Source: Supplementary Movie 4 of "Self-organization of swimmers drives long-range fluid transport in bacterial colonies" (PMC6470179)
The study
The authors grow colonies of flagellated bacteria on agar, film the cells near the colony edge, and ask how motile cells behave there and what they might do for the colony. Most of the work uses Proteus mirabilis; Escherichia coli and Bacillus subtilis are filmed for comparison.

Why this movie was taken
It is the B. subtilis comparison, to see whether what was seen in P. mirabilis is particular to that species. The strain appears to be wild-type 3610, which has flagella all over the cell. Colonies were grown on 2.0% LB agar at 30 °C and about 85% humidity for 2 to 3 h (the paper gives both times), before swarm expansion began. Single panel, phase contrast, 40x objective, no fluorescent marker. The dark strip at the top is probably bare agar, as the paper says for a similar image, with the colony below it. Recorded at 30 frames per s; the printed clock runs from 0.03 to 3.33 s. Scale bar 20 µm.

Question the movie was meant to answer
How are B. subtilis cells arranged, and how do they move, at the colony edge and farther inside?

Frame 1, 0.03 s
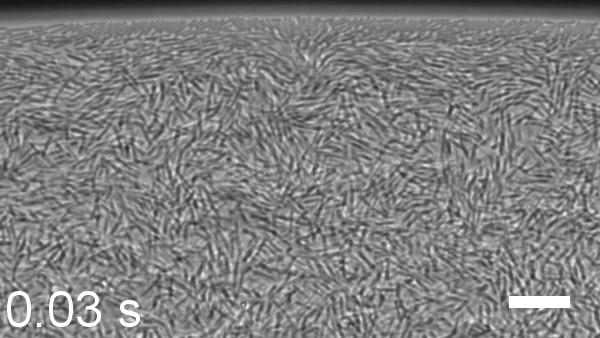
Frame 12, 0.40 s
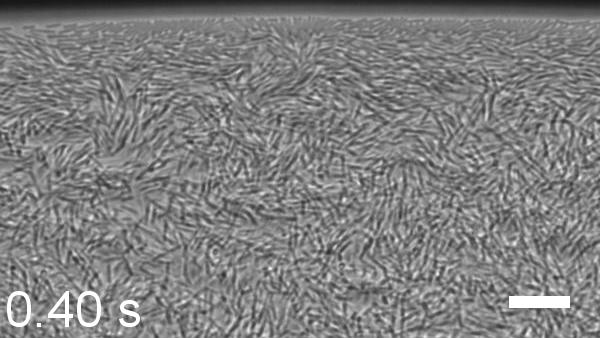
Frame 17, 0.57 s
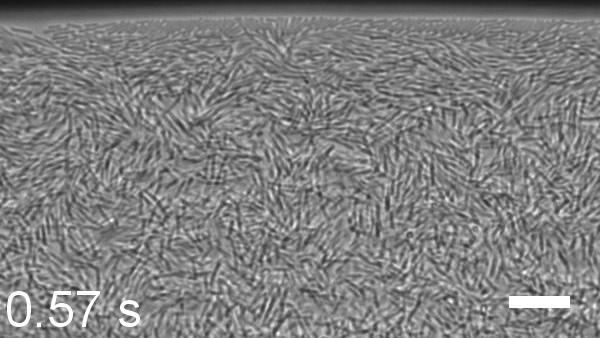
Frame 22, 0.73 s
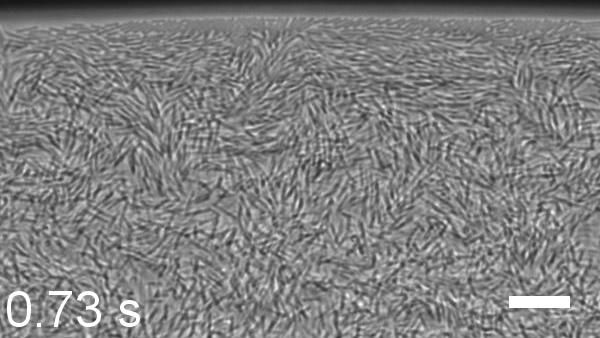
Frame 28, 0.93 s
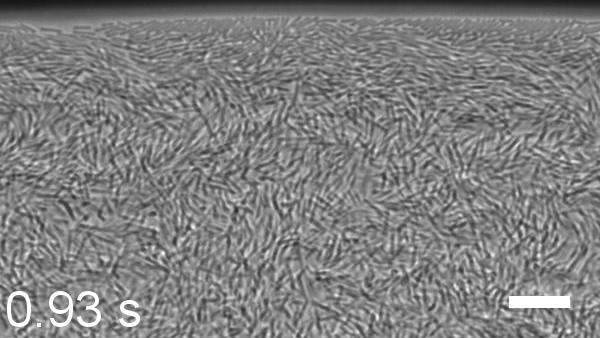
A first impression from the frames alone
Rim cells seem to travel along the border while their bodies point obliquely toward it. Many crowded rim rods look short, faint and angled outward, yet the rim as a whole moves clockwise. A rod driven along its own axis should press into the border, so its net motion would be sideways slip along the edge. In confined B. subtilis drops studied elsewhere, edge cells tilt against the wall and push fluid backward, so the bulk circulates the opposite way. Inference: the same geometry could make the inner counterclockwise lane partly a fluid-driven return flow, in which cells may even be carried against their heading. The faintness could instead come from the thin meniscus bending light.

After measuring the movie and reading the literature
Rim bacteria lean outward while streaming along edge
In one film of a Bacillus subtilis colony edge, a minority of the measurable patches of cells lean steeply toward the border while moving clockwise along it, so they slip partly sideways, but most measured patches travel nearly along their own axis, and the source paper already describes a tilted, clockwise rim in another species.

Three tests this idea needs cannot be run on this film: which end of each cell is the front, whether fluid flows backward in the inner lane, and whether faster filming would give the same speeds. The result is therefore narrower than the first reader's claim.

What is seen is a rim that streams one way while part of it leans. The outer 8 µm drifts clockwise at about 30 µm/s. At 3-4 µm depth the mean lean is about 12° outward in the direction of travel, fading to none by 10 µm. Of 3,029 matched rim patches, 492 lean 25-60°, and 95% of those move clockwise. They neither approach nor leave the border, so their path differs from their axis by a median 35° (417 moving patches). That is sideways slip. But 2,347 patches lie within 25° and travel close to their own axis, so slip describes a minority of what can be measured. Chance matching explains little: frames 25 apart give 58 hits.

Steeper patches are slower: 42 µm/s near parallel, 30 at 25-40°, 13 at 40-60°. One persistent fan supplies about a quarter of the steep patches; without it the figures are 34 and 19. Aliasing among close-packed rods could lower them too.

Tilt with clockwise motion appears in both other wild-type movies measured, E. coli and P. mirabilis, and net tilt is missing in the smooth-swimming B. subtilis mutant. The control is not perfect: the mutant's few outward-leaning patches also go mostly clockwise. Nor does lean alone set direction: 71% of patches leaning slightly the other way still move clockwise.

The cause is inferred. One lone B. subtilis cell meets the border nose-first, pivots clockwise and glides off nearly parallel. Crowding of such cells would hold some at a lean, which is also the authors' presumed explanation.

The return-flow half is untested here; my inner-lane speed comparison failed its null. In P. mirabilis, tracers circulate counterclockwise and stop when the outer ring is inactivated, while inner cells swim both ways with a weak bias, which argues against most being carried backward.

The paper already states the ~30° tilt and clockwise circulation for P. mirabilis, and its review file discusses the angle. Supplementary Fig. 2 plots the B. subtilis speed profile without the tilt. What is left is a modest B. subtilis measurement: a shallower lean, with slower travel at steeper lean. Interest is low.

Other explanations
1. Meniscus or static edge band makes the apparent tilt. Against: textures translate with the angle kept; background removed; null gives 58 of 3,029 matches. ~5% for the tilt, ~40% as part of the faintness (not tested).
2. Aliasing of close-packed rods moving ~3 px/frame. Cannot be excluded at 30 fps. Cannot make the tilt, but may cause the slowing of steep patches. ~5% for the whole effect, ~40% for part of the slowing.
3. Ordinary parallel swimming, with oblique cells as arrivals or local jams. For: 2,347 of 3,029 patches are within 25°; one slow fan supplies about 133 of 492 steep patches; jets reach the rim. Against: with that fan removed, 359 steep patches still move along the edge; tilt is skewed outward. ~20%.
4. Inner lane carried backward by fluid. Untested here: no tracers or polarity. CW and CCW patch speeds at 12-17 µm are 53.0 and 55.5 µm/s (difference CI -1.5 to 5.4), but lag-25 matching returns 459 against 1,860 hits with a similar flat histogram, so this is inconclusive. The published B. subtilis profile shows about -3.5 µm/s net. ~10%.

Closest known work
Nearest opened paper: PMC6470179 (source, main text and supplements read in passages). Same: tilted rim moving clockwise along the edge, plus outer-ring-driven CCW flow. Differs: tilt and tracers are for P. mirabilis. Left as new: only the tilt and its relation to speed in B. subtilis.
Lushi, Wioland and Goldstein, PNAS 2014: not found in the open collection (a guessed id failed), NOT opened; known through the source and peer review for oppositely moving rings in B. subtilis drops and flow-stabilised one-way motion. Edge-cell tilt there is from memory and the first reader, untested.
Wensink and Loewen 2008: only as cited in the peer review, not opened.
PMC6203773: passages opened; B. subtilis vortices among pillars; no rim tilt in those passages.
PMC12541401 and PMC4613199: not opened, only abstract openings seen; different results.

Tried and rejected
Inner-lane patch speeds as a gauge of fluid drift: failed the null (459 against 1,860 hits). Mirror-image lean as a rule: rejected; few places, and 71% of patches at -25 to -10° move CW, 87% and 93% in the E. coli and P. mirabilis movies. Edge-bead spacing as proof of close-packed tips: no clean period. Patches steeper than 60°: nearly static, ignored. Automatic segmentation of the lone cell in Movie 10 broke in frames 6-10; read by eye.

